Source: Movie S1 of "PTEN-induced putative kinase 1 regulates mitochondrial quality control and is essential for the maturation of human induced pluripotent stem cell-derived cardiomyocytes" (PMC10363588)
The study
The authors turn human induced pluripotent stem cells (reprogrammed from urine-derived renal epithelial cells) into cardiomyocytes using two small molecules, CHIR and then IWP2, that adjust Wnt signalling. They then test what PINK1 does in these cells.

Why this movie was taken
It is part of the basic description of the differentiation protocol, before any PINK1 manipulation. It should show a living, untreated culture at about differentiation day 7, when the medium is changed to one with B27 containing insulin and before the lactic acid selection step. The image is a single greyscale transmitted-light view with no fluorescent marker. Scale bar 300 µm. The small box at top left is a screen overlay, not explained. No clock is printed, the frame interval is not given, and many frames are repeats.

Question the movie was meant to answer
What do the cells in the culture look like at this stage, and do they show any activity over time, and if so where and in what pattern?

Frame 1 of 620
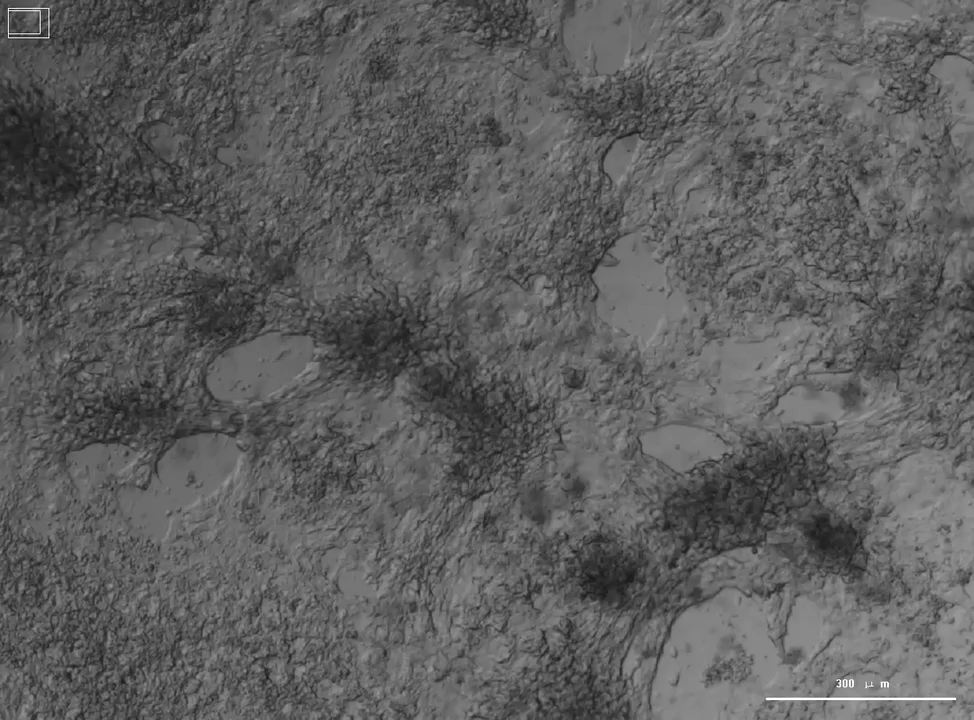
This culture is human stem cells being steered into heart muscle. In this kind of protocol, CHIR activates Wnt signalling to push the cells into mesoderm, and IWP2 then blocks Wnt secretion so that part of the mesoderm commits to the cardiac lineage. By about day 7, young cardiomyocytes elsewhere are assembling sarcomeres, calcium-handling machinery and gap junctions. A spontaneous action potential lets calcium in, more is released from internal stores, myosin pulls on actin, and current passing between coupled cells can make a whole patch shorten together. The movie asks whether this culture has reached that stage, and where.

In this frame the cells form a nearly continuous but uneven sheet. They have piled into dense, multilayered mounds and ridges that block and scatter the transmitted light, joined by thinner areas and strands of aligned cells. Rounded cell-free gaps with smooth, concave margins suggest that the sheet is under tension and has pulled back from the substrate, though patchy cell loss could also leave them. Loose rounded bodies are probably dead or detached cells. Lactate selection has not yet been applied, so non-cardiac cells are probably mixed in, and shape alone cannot identify them. The mounds are plausible cardiac clusters, but a single frame cannot show beating.

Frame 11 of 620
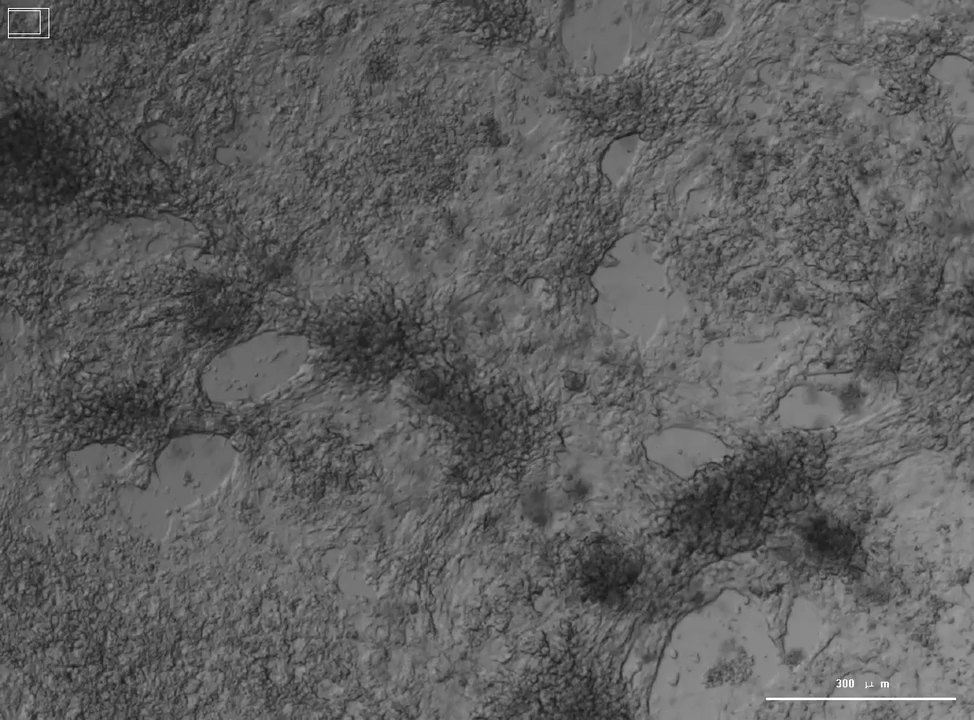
Force is already rising in some parts of the sheet and falling in others, the first sign that contractile cells are active here. The middle of the culture lets go: the edge of the small gap beside the large lower mound slides about 10 µm toward that mound, and the dense patch above the small upper gap and the cell band beside the largest gap re-expand by about 3% in area. Meanwhile two mounds beyond the oval gap, one at the field's border and a smaller one by the paired arched gaps, compact by about 4%, as does the dense patch at the lower border. The oval gap's near end is carried about 10 µm away from the central mound. The far lower sheet moves less than 1 µm, so stage drift cannot explain this.

Probably the first frame caught central cardiomyocytes contracting. They are now relaxing while those in the outlying mounds shorten later, and cell-cell junctions and matrix pass both effects to the gap margins. The central mound's lower arm stays nearly as compact as before, so release is not uniform. A return and repeat would be needed to call this beating.

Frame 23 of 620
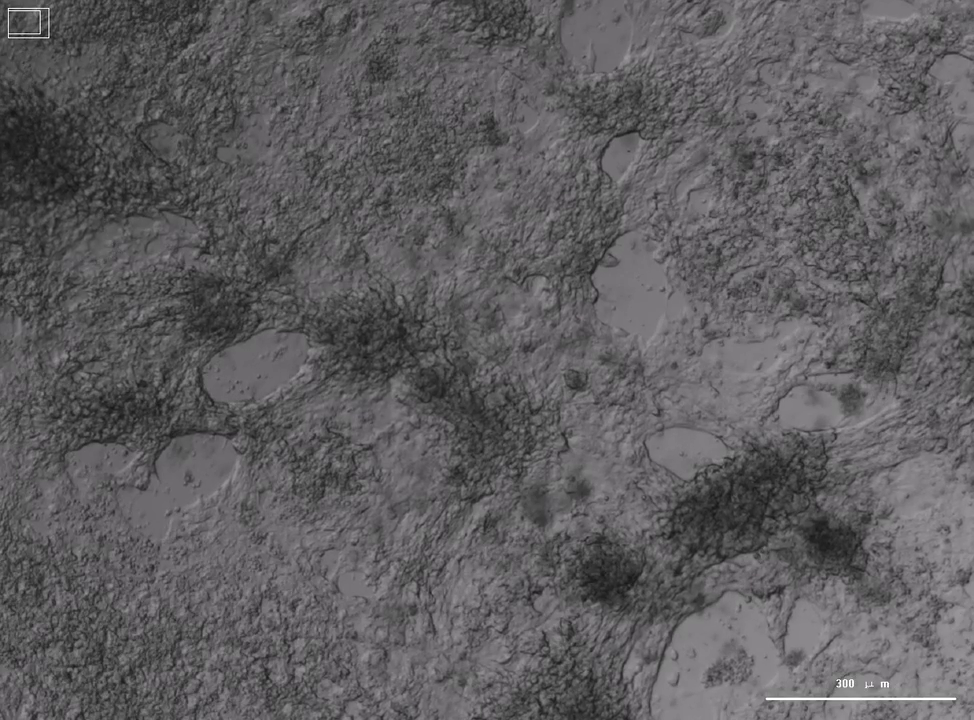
The sheet is now relaxing, gradually and almost everywhere at once. The central mound's lower arm loses density and regains about 4% of its area, and the small slit beside it drifts about 5 µm away. The mounds beyond the oval gap re-expand by about 3%, and the border mound slides roughly 4 µm back. The dense patch above the small upper gap moves about 3 µm toward the field edge, and the rim of the wide gap below the large lower mound sinks about 3 µm. The large lower mound is the exception, staying dark and compact. The far lower sheet still does not move.

Probably calcium is being returned to internal stores and pumped out of the cells, so myosin detaches and the stretched sheet and matrix draw the tissue back. Many small steps rather than one jump fit recoil slowed by a thick, viscous tissue, or slow calcium removal in immature cells. The large lower mound may relax later than its neighbours, or its thickness may keep it dark. A slow release of tension by non-cardiac cells is not excluded, because no second pull has followed.

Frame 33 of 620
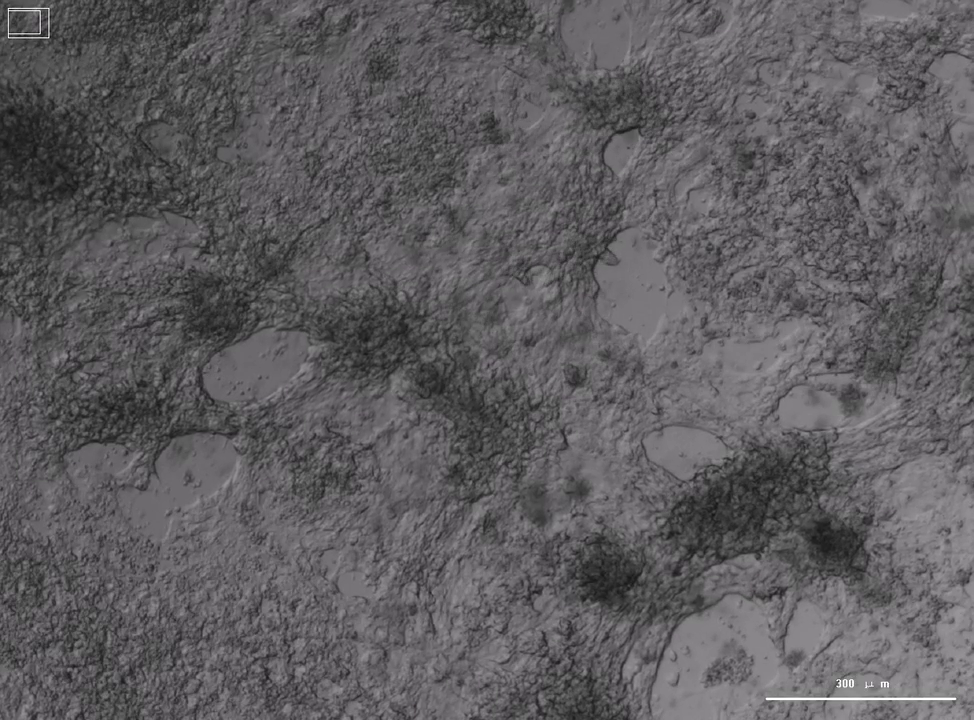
A second contraction begins, and it starts in the dense patch above the small upper gap, which makes phasic pulling by cardiomyocytes much more likely than steady tension. After the last of the relaxation, this patch is first tugged about 5 µm toward the field edge and slightly stretched. In the next step it darkens and loses about 8% of its area, as does the strip between it and the field edge. The cell band beside the largest central gap is drawn about 6 µm toward the patch, and the compact cluster and small slit follow by 3–5 µm. The central mound's lower arm is slightly stretched and less dense, so it is being pulled rather than pulling. The far lower sheet stays put.

Probably an action potential has raised calcium in the patch's cardiomyocytes and their sarcomeres are shortening together. The tug beforehand suggests that cells nearer or beyond the field edge shortened first, so the true starting point may lie outside the view. The gap by the large lower mound shifts about 4 µm away from that mound, opposite to its movement after the first frame, which fits that earlier movement being release.

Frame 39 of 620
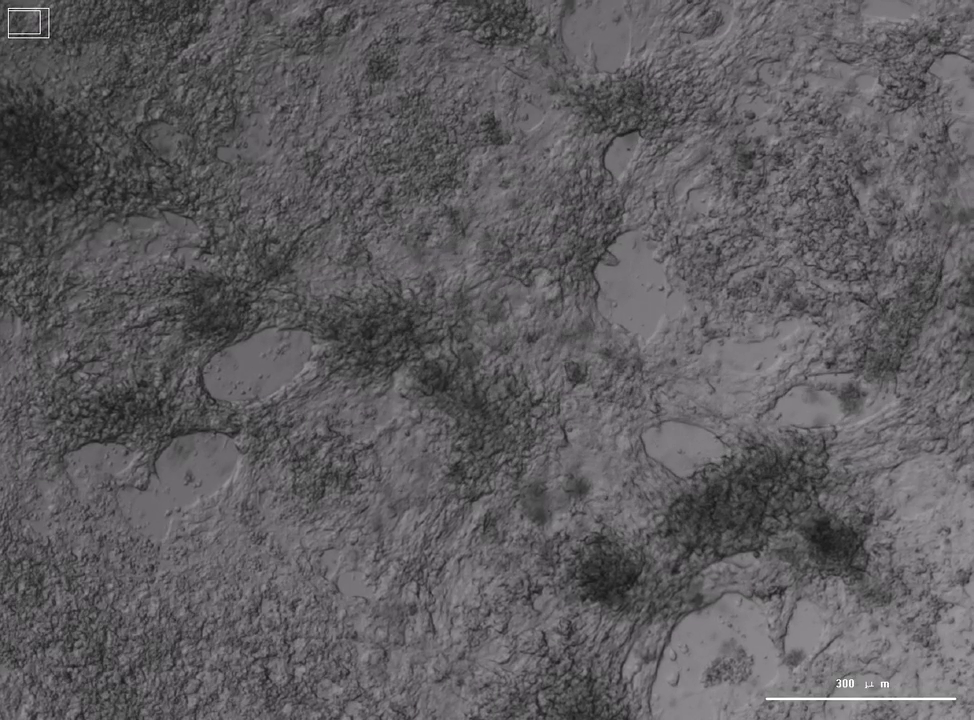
The contraction spreads from the upper patch into the cell band beside the largest central gap. The tissue holds still, then in one step the band and the sheet between it and the central mound lose about 8% of their area. The compact cluster is drawn another 5 µm toward the band, and the edge of the gap beside the large lower mound moves about 8 µm toward the middle. From the other side, the small upper gap and the upper rim of the largest gap move about 5 µm toward the band, carrying the still-shortened upper patch.

This convergence places active shortening in the band, probably because excitation has passed through gap junctions from the patch. The central mound's lower arm is stretched by about 2% and is paler, and the large lower mound is stretched by a similar amount, so both are still being loaded by their neighbours. Tissue along the field edge on the far side of the quiet sheet beyond the largest gap also moves and begins to shorten, so activity may be travelling around that sheet by a second route. The far lower sheet stays almost fixed.

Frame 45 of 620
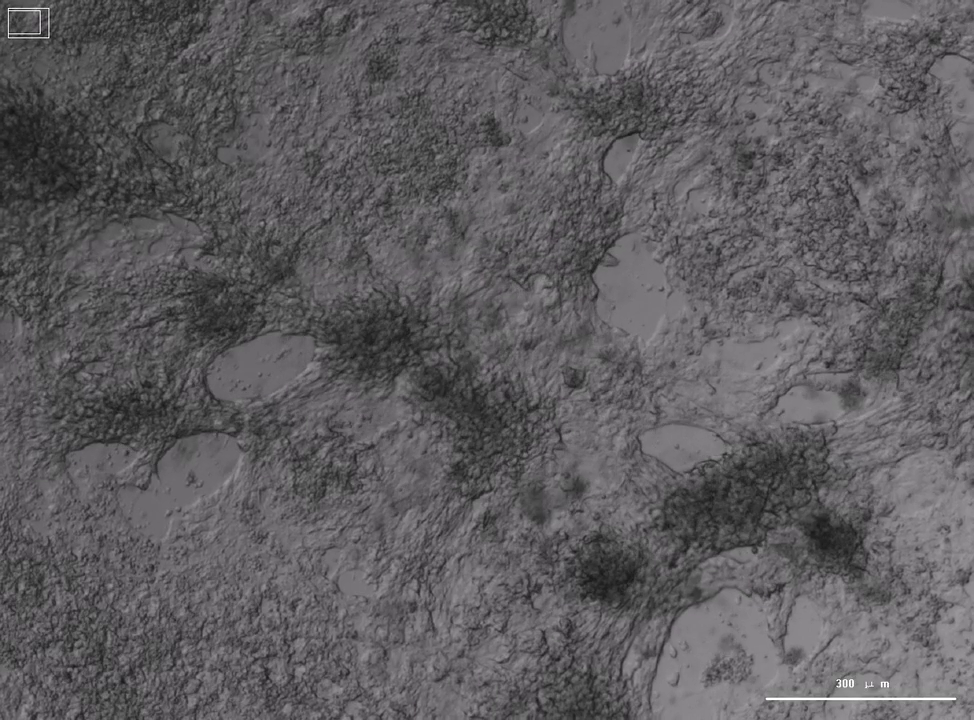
The contraction reaches the central mound's lower arm. After a brief hold, one step turns this arm from stretched to compact: it darkens, its texture sharpens and it loses about 10% of its area. Active shortening of stacked cardiomyocytes is the likely cause, although a focus shift could exaggerate the darkening.

The neighbours support this. The small slit is drawn about 9 µm toward the arm, the compact cluster drops back by a similar distance, and the oval gap's far margin moves about 6 µm toward the mound, so that gap is carried along more than narrowed. Tissue between the large lower mound and the gap above it shortens by about 6% in the same step. The large lower mound is lifted about 6 µm, flattening the gap beside it, and the rim of the wide gap below jumps about 9 µm toward it.

The upper patch and band have begun to re-expand, so the pull is travelling: patch, then band, then arm. Gap-junction spread is plausible. A purely passive lag would not easily make the arm more compact than at rest. The mounds beyond the oval gap are only pulled so far, and the far lower sheet stays nearly still.

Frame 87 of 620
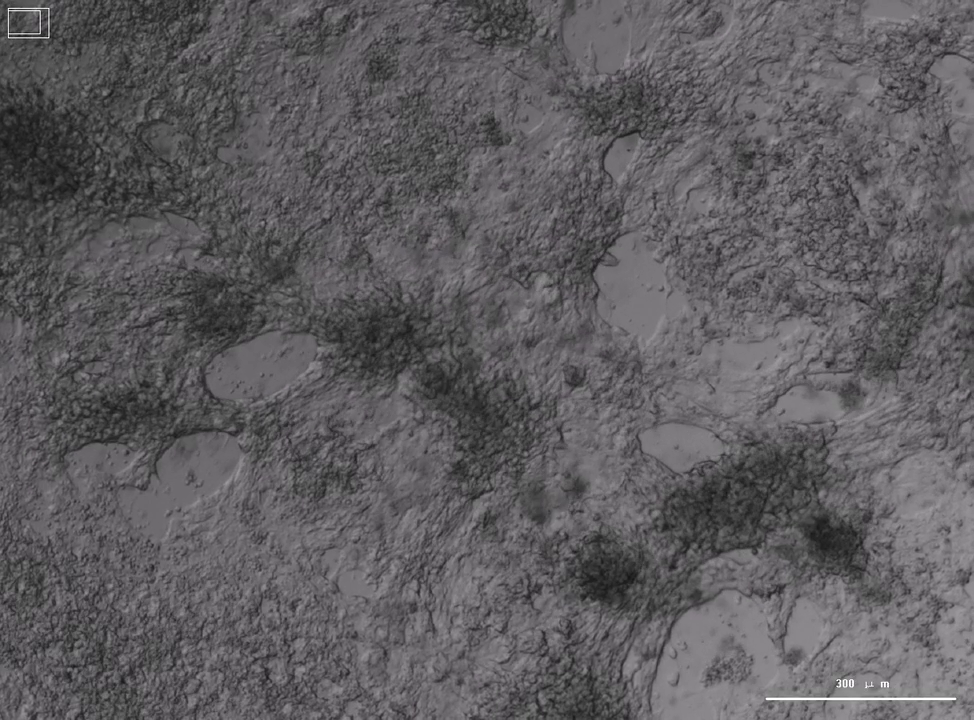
The beat now runs its full course and starts again, supplying the return and repeat that were missing, so rhythmic beating by cardiomyocytes becomes the best explanation. First the contraction reaches the outlying tissue: within about 4–10 movie frames the two mounds beyond the oval gap and the dense patch at the lower border go from slightly stretched to about 4–5% compacted, and the border mound is drawn about 5 µm. The large lower mound shortens last and most slowly. Meanwhile the upper patch and band, then the central arm, lengthen, and the gap edge beside the large lower mound slides about 15 µm back toward that mound.

Relaxation probably follows calcium being pumped back into stores and out of the cells. By frame 73 nearly all regions are relaxed. The upper patch is then tugged toward the field edge again and shortens at frame 77, about 44 frames after its previous onset. The band follows by frame 83, and the arm darkens at frame 87. The same order twice argues for a wave spreading from one side. At this moment the arm's pull is fresh, so the compact cluster has not fully dropped back and the oval gap is a few micrometres wider than at frame 45. The far lower sheet does not take part, and the real rate remains unknown.

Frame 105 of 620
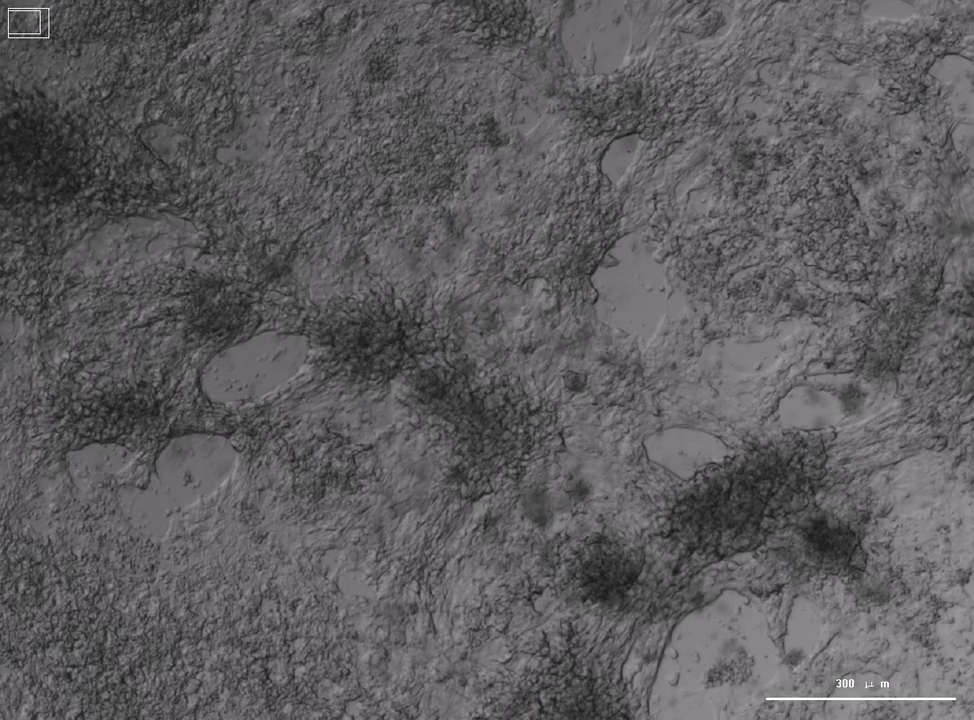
The wave has moved on to the outlying mounds, so the front of the network relaxes while its far end contracts. The two mounds beyond the oval gap and the dense patch at the lower border change from slightly stretched to about 4–5% compacted, and the border mound is drawn about 5 µm. The large lower mound, stretched until now, also begins to shorten and darkens. Meanwhile the upper patch and the band by the largest gap regain about half of their lost area, and the compact cluster drops about 9 µm as the band releases it. The central mound's lower arm remains compact, only just starting to ease.

These opposed changes explain the gaps. The oval gap's near end moves about 14 µm away from the central mound and its far end about 8 µm the same way, as the outlying mounds pull from one side and the centre yields on the other. The gap edge beside the large lower mound slides about 14 µm toward that mound, probably part recoil and part the mound's own shortening. The mounds therefore contract in sequence rather than together, probably as excitation crosses gap junctions between them. The far lower sheet remains almost fixed.

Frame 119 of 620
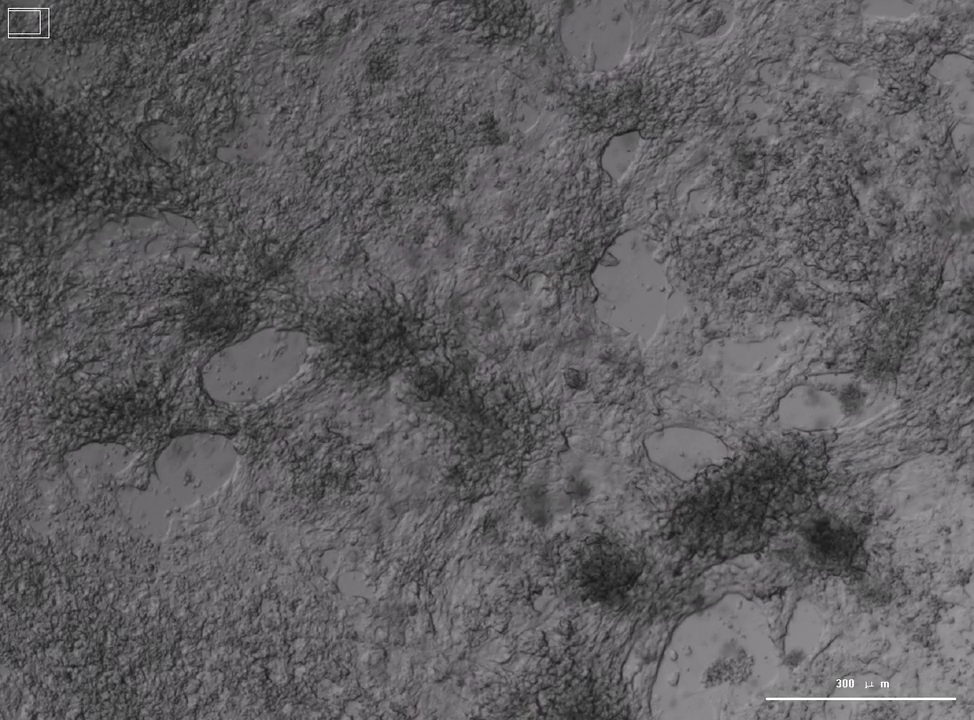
The whole contractile network is now relaxing toward rest. In a few small steps the central mound's lower arm thins, pales and regains nearly all of its area, and the two mounds beyond the oval gap and the dense patch at the lower border do the same. The border mound slides about 5 µm back. The oval gap is stretched a little along its short axis as its margins let go, and the largest central gap's upper rim moves about 4–5 µm back toward the upper patch. Probably cytosolic calcium has fallen in these cardiomyocytes, so cross-bridges detach and the stretched sheet recoils.

The large lower mound is the last to let go: it is still about 1% compacted when the other mounds have returned, while the rim of the wide gap below it sinks another 3–6 µm away from it. It also shortened last, so its late relaxation fits late activation, although its thickness could slow both movements. The upper patch stays slightly short of full length. The far lower sheet remains nearly still, so force continues to be confined to the mound-bearing region.

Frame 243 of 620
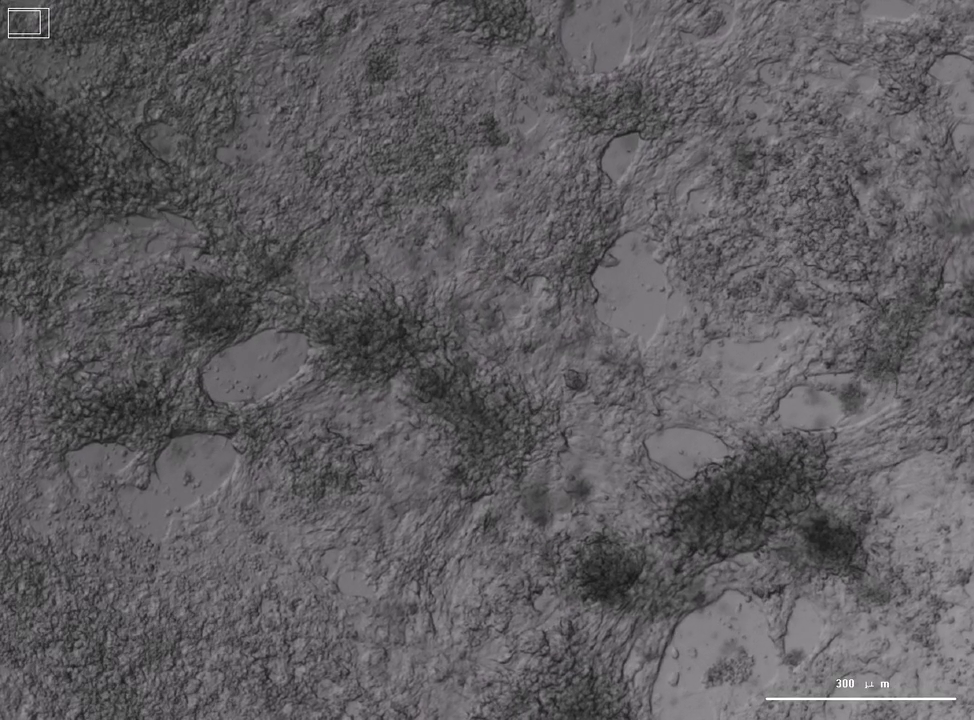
The culture keeps beating without remodelling: three more beats repeat the same travelling contraction, and mounds, gaps and bridges all keep their places. The upper patch shortens at about frames 125, 167 and 213, each time just after being tugged toward the field edge. The band by the largest gap follows within a few frames while the central mound's lower arm is stretched and pale. The arm darkens and compacts next, at about frames 135, 177 and 223, together with tissue above the large lower mound. The mounds beyond the oval gap and the patch at the lower border shorten about 4–6 frames later, and the large lower mound slowest of all. The current frame catches late relaxation, with the arm still about 3% compacted and the large lower mound near its most compact.

In each distant region, stretch precedes shortening below its resting size, so mechanical lag alone is unlikely. Probably an early-firing group excites its neighbours through gap junctions in a fixed order. Stretch itself could also help trigger the later cells. The sheet between the band and the border mound is only stretched, as expected of passive tissue, and the far lower sheet does not join in. The real rate remains unknown.

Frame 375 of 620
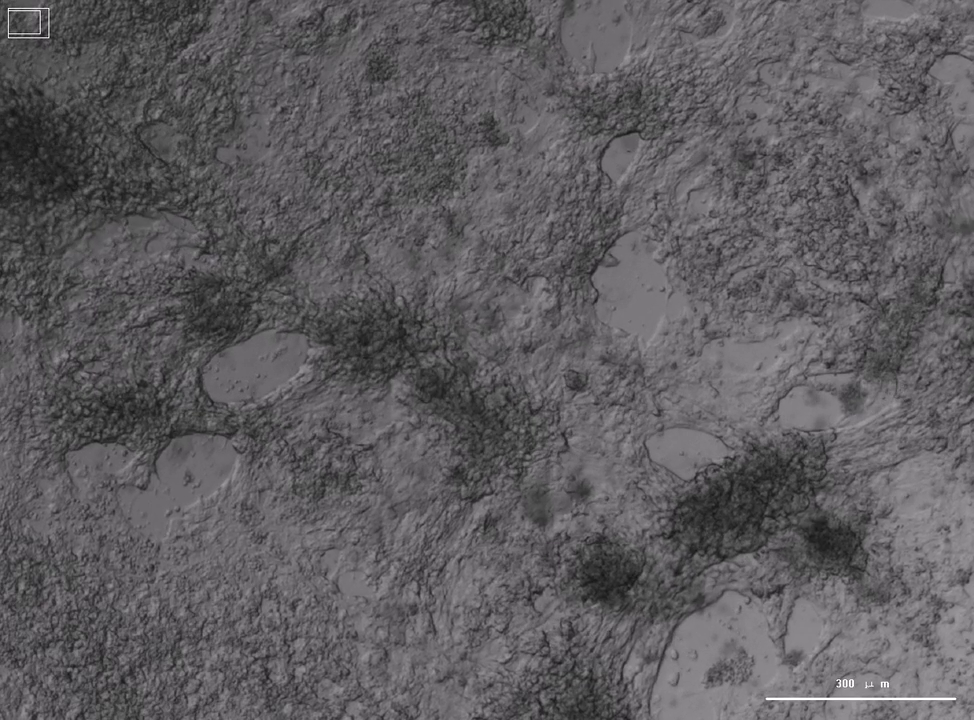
The cardiomyocyte network keeps beating on the same layout, with no visible gain or loss of contractile territory since frame 243. Three beats pass, beginning in the upper patch near frames 263, 305 and 347, so the interval holds at about 42–50 movie frames. The same groups are recruited each time and the compact cluster travels about 13–14 µm in every beat, so strength as well as timing is steady.

Within a beat, the upper patch and band shorten first and stretch the tissue below, including the central arm and the large lower mound, which looks paler and softer while it is loaded. The arm then thickens and darkens, and the edge of the lower gap swings more than 10 µm toward the middle. The border mound is drawn after the arm. Little of the cycle is true rest: relaxation takes over half of it and ends shortly before the next upper-patch tug. The current frame lies late in that relaxation, with the arm still darker than at rest. Slow easing fits calcium removal and elastic recoil, with viscous drag in thick tissue as another cause. The far lower sheet remains a poor participant.

